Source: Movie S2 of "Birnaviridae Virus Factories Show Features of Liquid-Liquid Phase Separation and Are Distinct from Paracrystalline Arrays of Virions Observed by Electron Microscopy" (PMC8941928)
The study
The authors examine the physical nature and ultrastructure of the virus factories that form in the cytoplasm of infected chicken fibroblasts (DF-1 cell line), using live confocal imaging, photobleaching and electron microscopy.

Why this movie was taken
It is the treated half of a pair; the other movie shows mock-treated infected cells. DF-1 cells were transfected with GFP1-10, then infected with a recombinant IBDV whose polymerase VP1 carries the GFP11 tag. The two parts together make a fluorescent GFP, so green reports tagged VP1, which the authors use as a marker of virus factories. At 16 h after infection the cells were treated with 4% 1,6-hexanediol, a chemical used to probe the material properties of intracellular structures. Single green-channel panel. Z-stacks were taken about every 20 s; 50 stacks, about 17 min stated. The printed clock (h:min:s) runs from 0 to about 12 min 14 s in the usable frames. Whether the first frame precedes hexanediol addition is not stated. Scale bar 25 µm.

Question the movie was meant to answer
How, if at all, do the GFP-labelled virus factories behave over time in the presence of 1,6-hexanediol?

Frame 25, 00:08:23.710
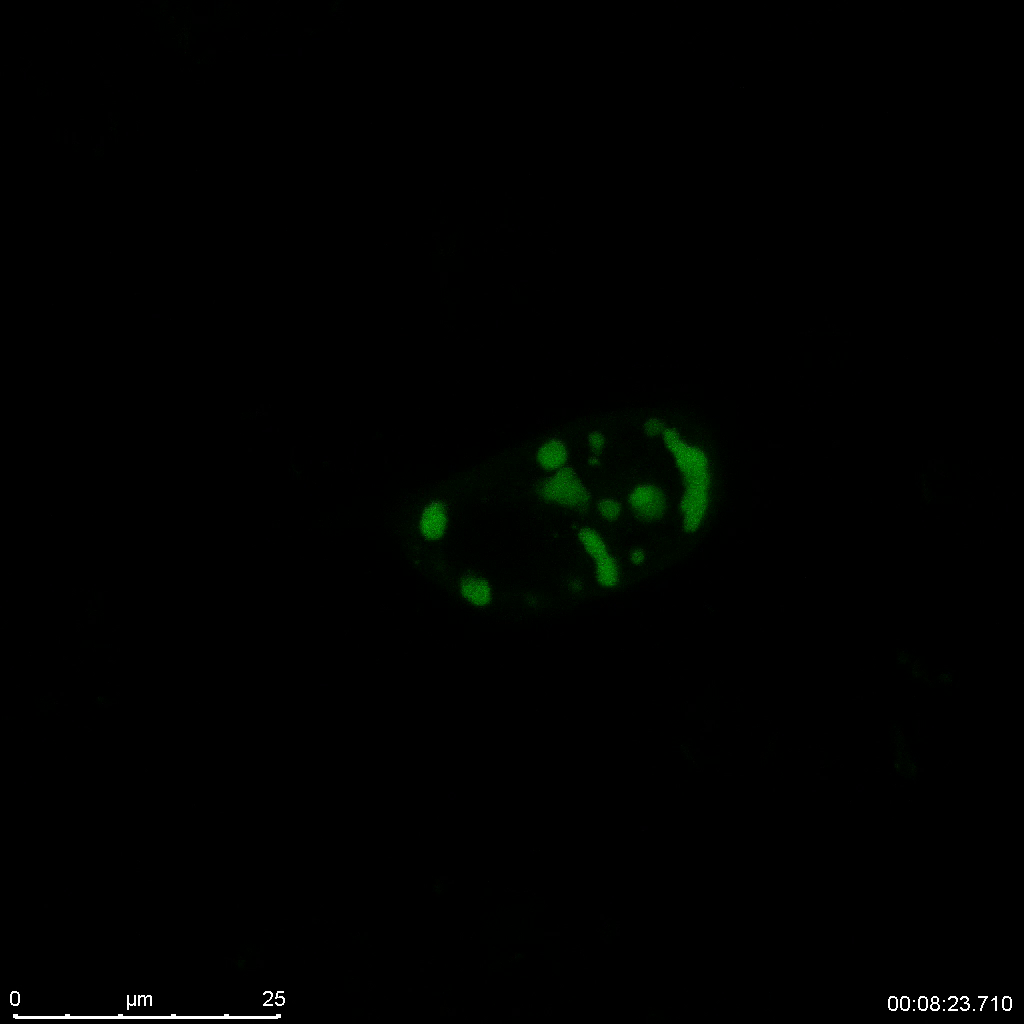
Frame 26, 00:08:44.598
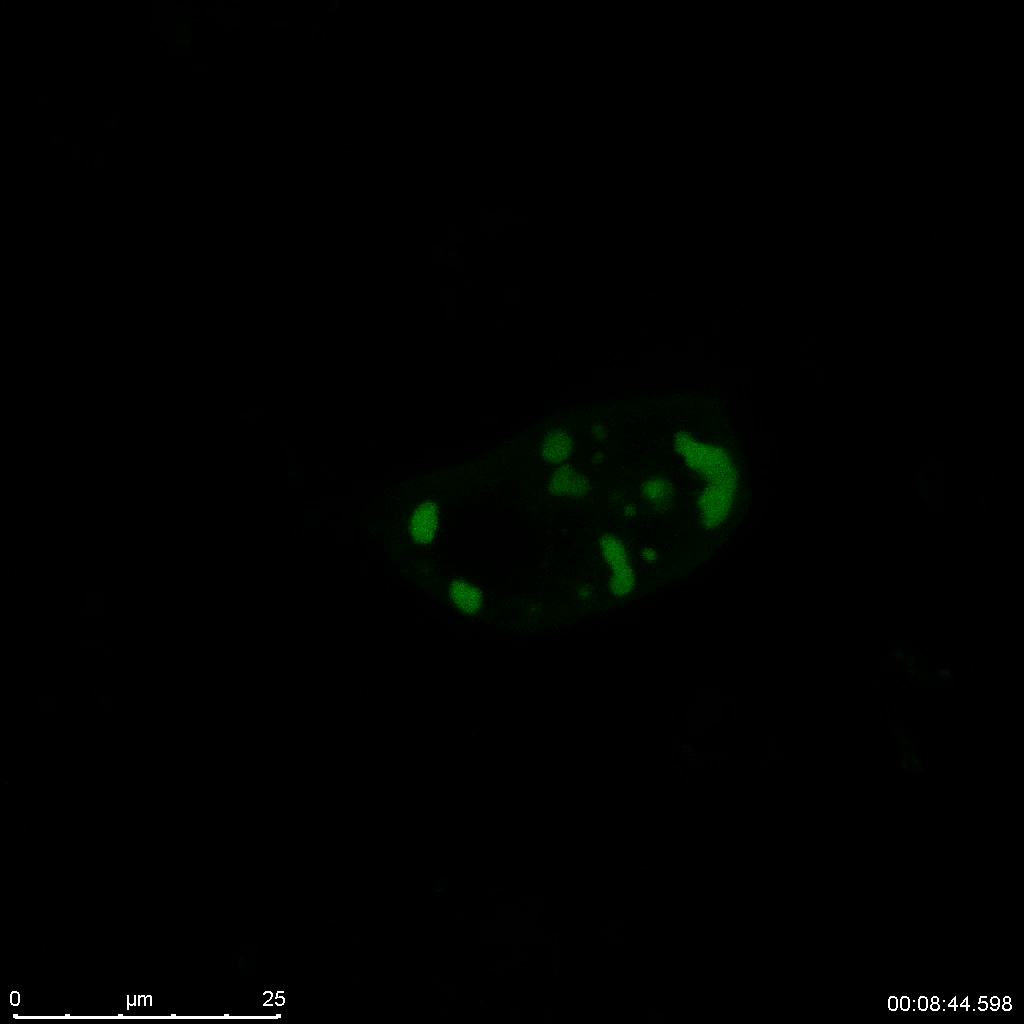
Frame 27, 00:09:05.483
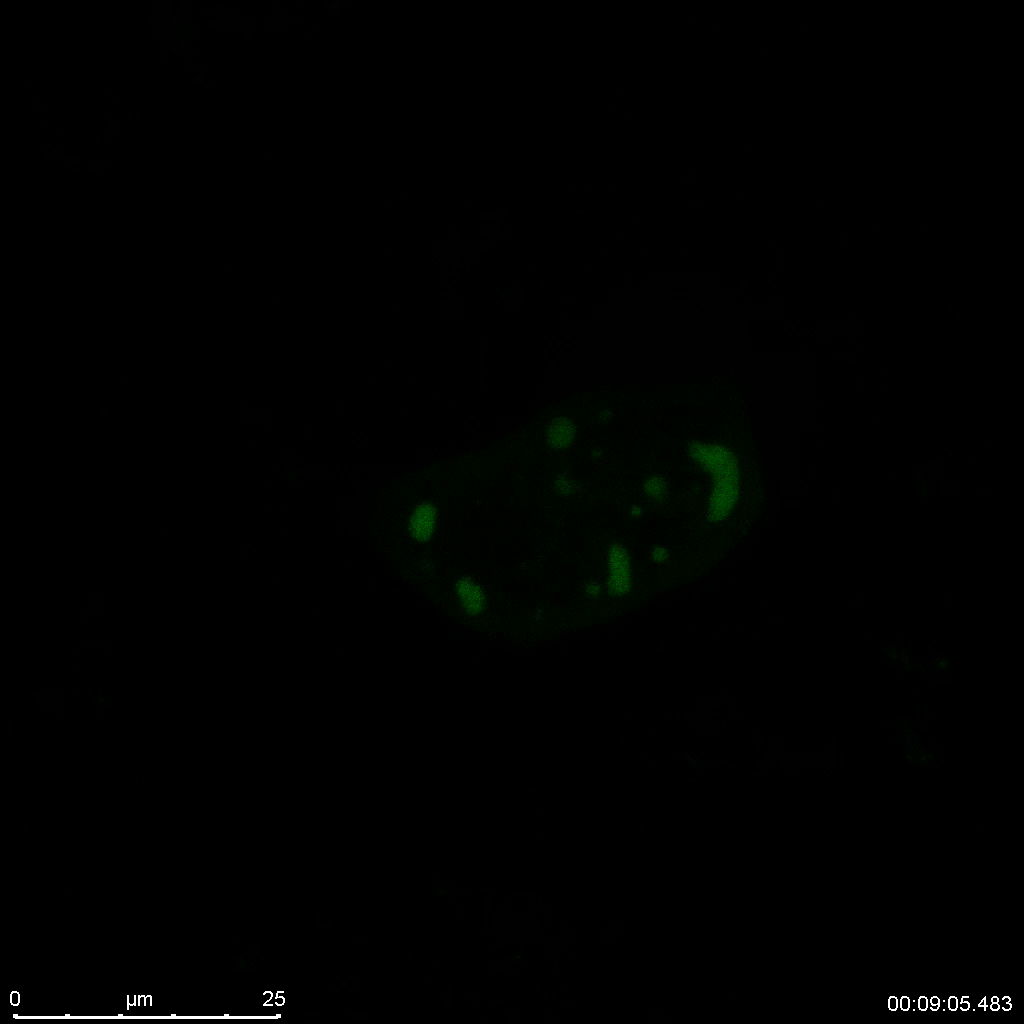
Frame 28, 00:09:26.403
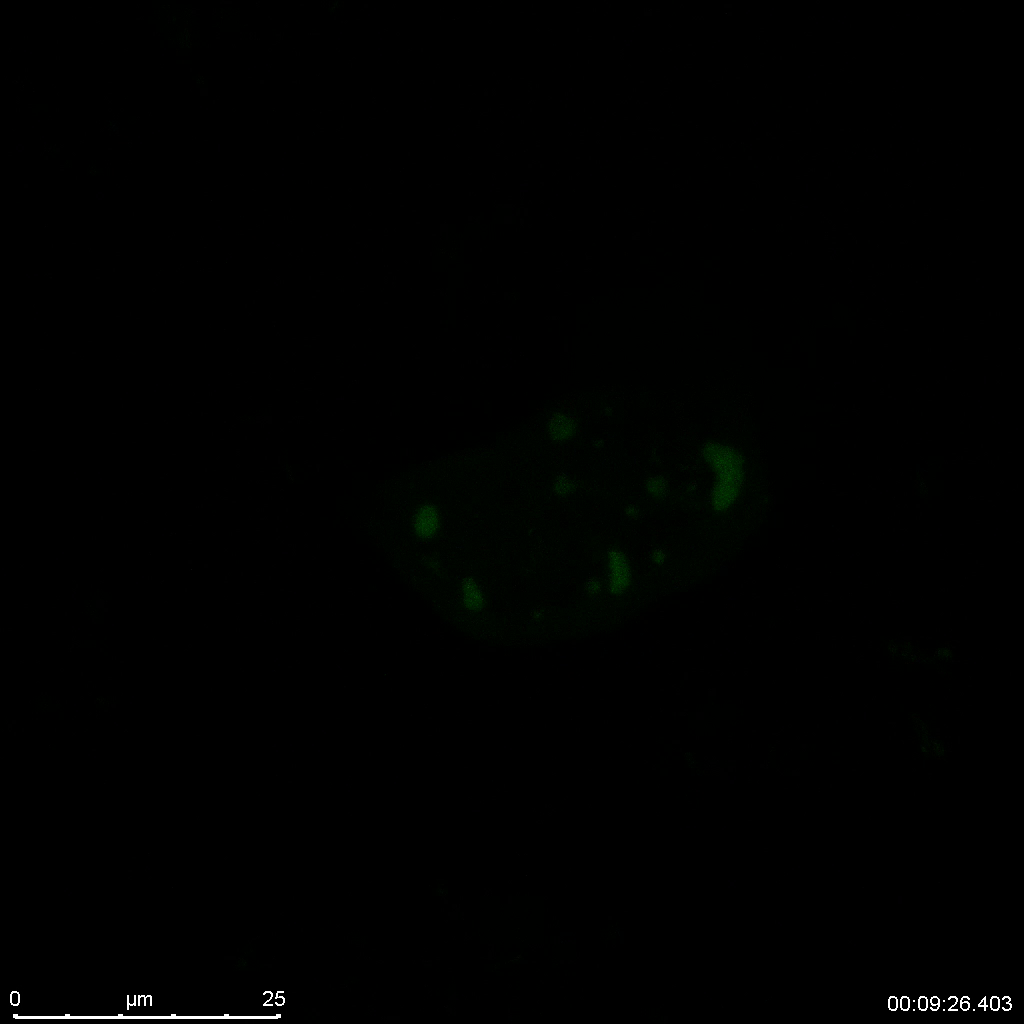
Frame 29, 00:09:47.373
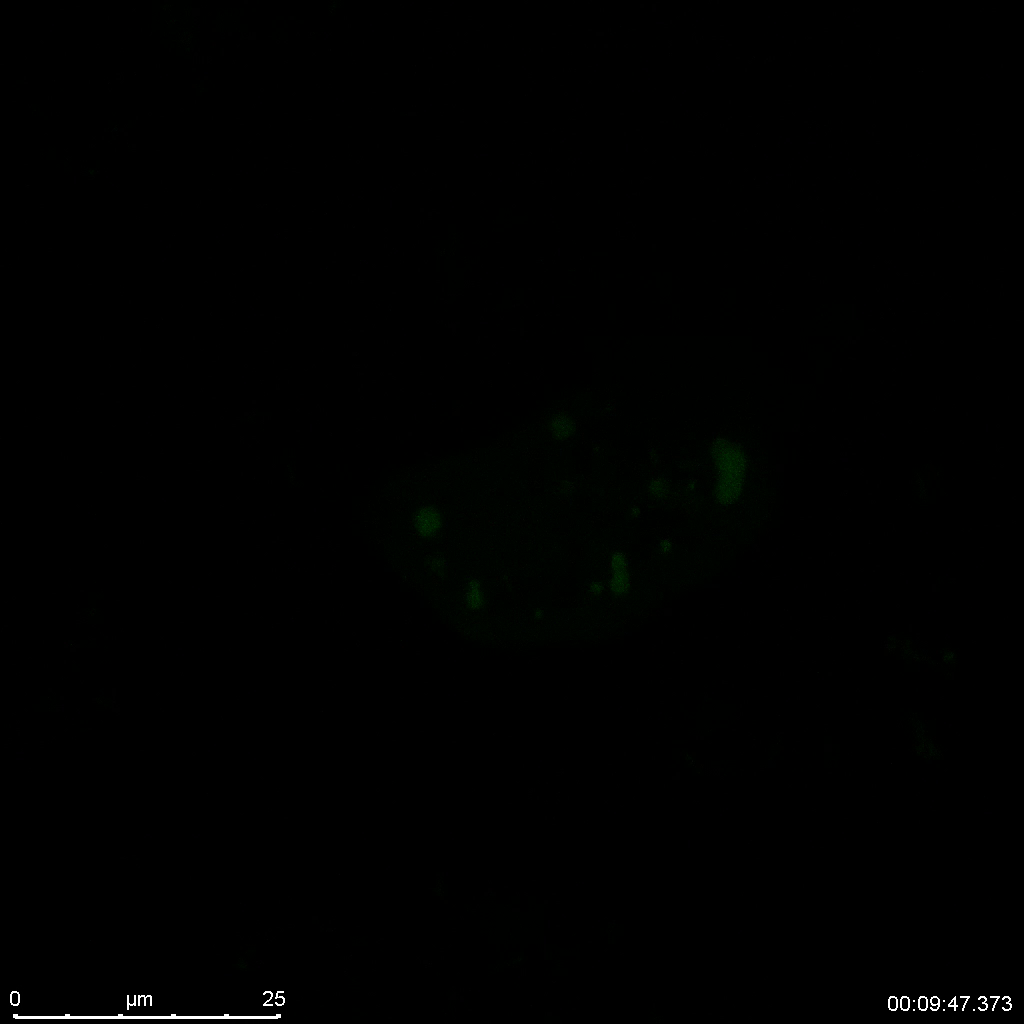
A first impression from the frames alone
The cell expands before its factories lose VP1, so swelling or membrane failure may trigger dissolution. Seen: large factories persist for about 8 min. The outline then widens at 8:24 and again at 8:44, and the sharp VP1 loss follows at 8:44 to 9:26. A steady direct action of hexanediol on hydrophobic contacts does not by itself predict an abrupt switch tied to a change in cell volume. Inference: membrane failure could let in water or more hexanediol and dilute the proteins, salts or crowders that hold factories together. Established: other condensates (MxA, cited in the notes) disassemble on dilution or membrane puncture. Late arrival of hexanediol could produce both events independently, and only one cell is shown.

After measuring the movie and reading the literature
Infected cell swells, perhaps leaks, as factories fade
In the single treated cell filmed to show that a chemical dissolves virus factories, the cell first shrinks, then suddenly expands, and the glowing viral polymerase drops sharply in its large factories one or two frames later, possibly because the cell has begun to leak.

The tests that would settle the cause cannot be run: there is one treated cell, no permeability dye, no second marker and no stated addition time. What follows separates what is seen from what is proposed.

Seen. In 1 of 1 treated cells the footprint contracts by about 18% over five minutes, then expands abruptly. This is not brightening mistaken for growth. Ten trackable landmarks of 15 spread apart, with area scale up 7% at frame 25, 30% at frame 26 and 35% at frame 27; 42 of 45 pair distances have grown by frame 26. The same test on 18 landmarks in the mock cell finds a change of about 1%.

Sharp VP1 loss follows. Fixed apertures on five large factories all fall 43-47% between frames 26 and 27, and four of five were still at or above their frame 24 level at frame 26. But the order is not clean. The factory share of VP1 starts slipping at frames 24-25, and summed factory signal is already down 19% from frame 25 to 26 while signal outside factories rises. Redistribution therefore begins with the expansion; the steep loss comes one or two frames later.

With the steep loss, a faint patch appears outside one margin, the nuclear region brightens, and signal disappears from the whole cell with a 40 second half-life, against 413 seconds before.

Proposed. Escape of VP1 through a failed membrane explains the whole-cell loss better than dissolution in a sealed cell, which should only move signal into the cytosol. I give that contribution about 65%. Whether membrane failure triggers disassembly is a different question, about 30%: hexanediol could cause both, and the simultaneous start favours that at least as much. Dilution by swelling is not excluded. The patch may be a bleb, and lost fluorescence need not be lost protein. The published FRAP measured mixing inside a factory, so it does not show how fast VP1 exchanges with the cytosol.

The source figure pictures this cell, enlarged at 08:44 and fading at 09:05, without comment on swelling in the passages read. The nearest known result is that MxA condensates need an intact plasma membrane and empty when saponin punctures it. Early rotavirus viroplasms dissolve in under 30 seconds and reform after washout, which argues for direct action. Diol toxicity in DF-1 cells is already acknowledged. What remains new is the order of events in one cell, and a caution about this one movie; it does not overturn the liquid-like nature of the factories.

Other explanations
1. Arriving or accumulating hexanediol causes swelling, permeability and dissolution in parallel (about 45%). For: addition time not stated and stills start at 06:56/07:00; early rotavirus viroplasms dissolve in <30 s in 4% hexanediol; redistribution and expansion begin together. Against late arrival: this cell contracts from f1, the mock does not to that degree; no stage or background jump. Not excluded.
2. Dilution by water influx as trigger (about 15%). For: expansion and redistribution coincide; 1 of 5 large factories (top) and the central cluster decline at f26; MxA condensates disassemble in hypotonic buffer. Against: 4 of 5 large factories keep at least their f24 signal at f26. One frame may be too short to exclude it, and volume was not measured.
3. Artefact of focus, bleaching or display (about 5-10% for the loss). For: +19% at f25. Against: landmark spread, steady background, mock unchanged. Bleaching alone does not explain a tenfold rate change; lost fluorescence without lost protein (hexanediol acting on split GFP) is untested.
4. Nuclear brightening: hexanediol opens nuclear pores in yeast, envelope failure, or cytoplasm above and below the nucleus; cannot tell.
The percentages for 1 and 2 are for the trigger of disassembly and sit beside the 30% for membrane failure; the remainder is other causes.

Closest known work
Nearest: PMC9655878 (opened, passages). MxA condensates disassemble within 1-2 min in hexanediol or hypotonic buffer, and need an intact plasma membrane; saponin disassembles them with net loss of MxA from the cell. Same: membrane failure empties a membraneless body. Differs: MxA and detergent; the passages read do not test whether hexanediol acts through lysis.
PMC12893007 (opened, passages): IBDV puncta in DF-1 cells; diols notably toxic, cells succumb even to 1,3-propanediol, responses vary. Same system and caution; no swelling-then-loss sequence in the passages read.
PMC8369800 (opened, passages): 5-10% hexanediol lowers viability; cites loss of membrane integrity and shrinkage.
PMC8561643 (opened, passages): early rotavirus viroplasms dissolve in <30 s and reform after washout, which speaks for direct dissolution.
PMC10376917 (opened, passages): hexanediol lets a 177 kDa reporter into yeast nuclei.
PMC10218678 (opened, passages): review says near-complete loss within 90 s of treatment; the movie clock shows about 8 min before the switch.
Left as new: only the time order in this one cell, and the caution it puts on reading this movie.

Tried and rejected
Threshold artefact for expansion: rejected by relative edge and by landmarks with a mock control. Stage drift: rejected from left and top background; bottom strip unstable because of moving debris. Fixed apertures replaced half-maximum areas, which can grow by blur or merging. Withdrawn after checking: that swelling alone is insufficient (factory signal is already down 19% at f26), and that FRAP proves fast drainage (it measured mixing inside a factory). Factory rounding before swelling: solidity varies with segmentation, not claimed. Addition time from a disturbance shared with the mock: none found. Literature search for hexanediol-induced swelling or rupture in live imaging: no direct precedent among the hits.

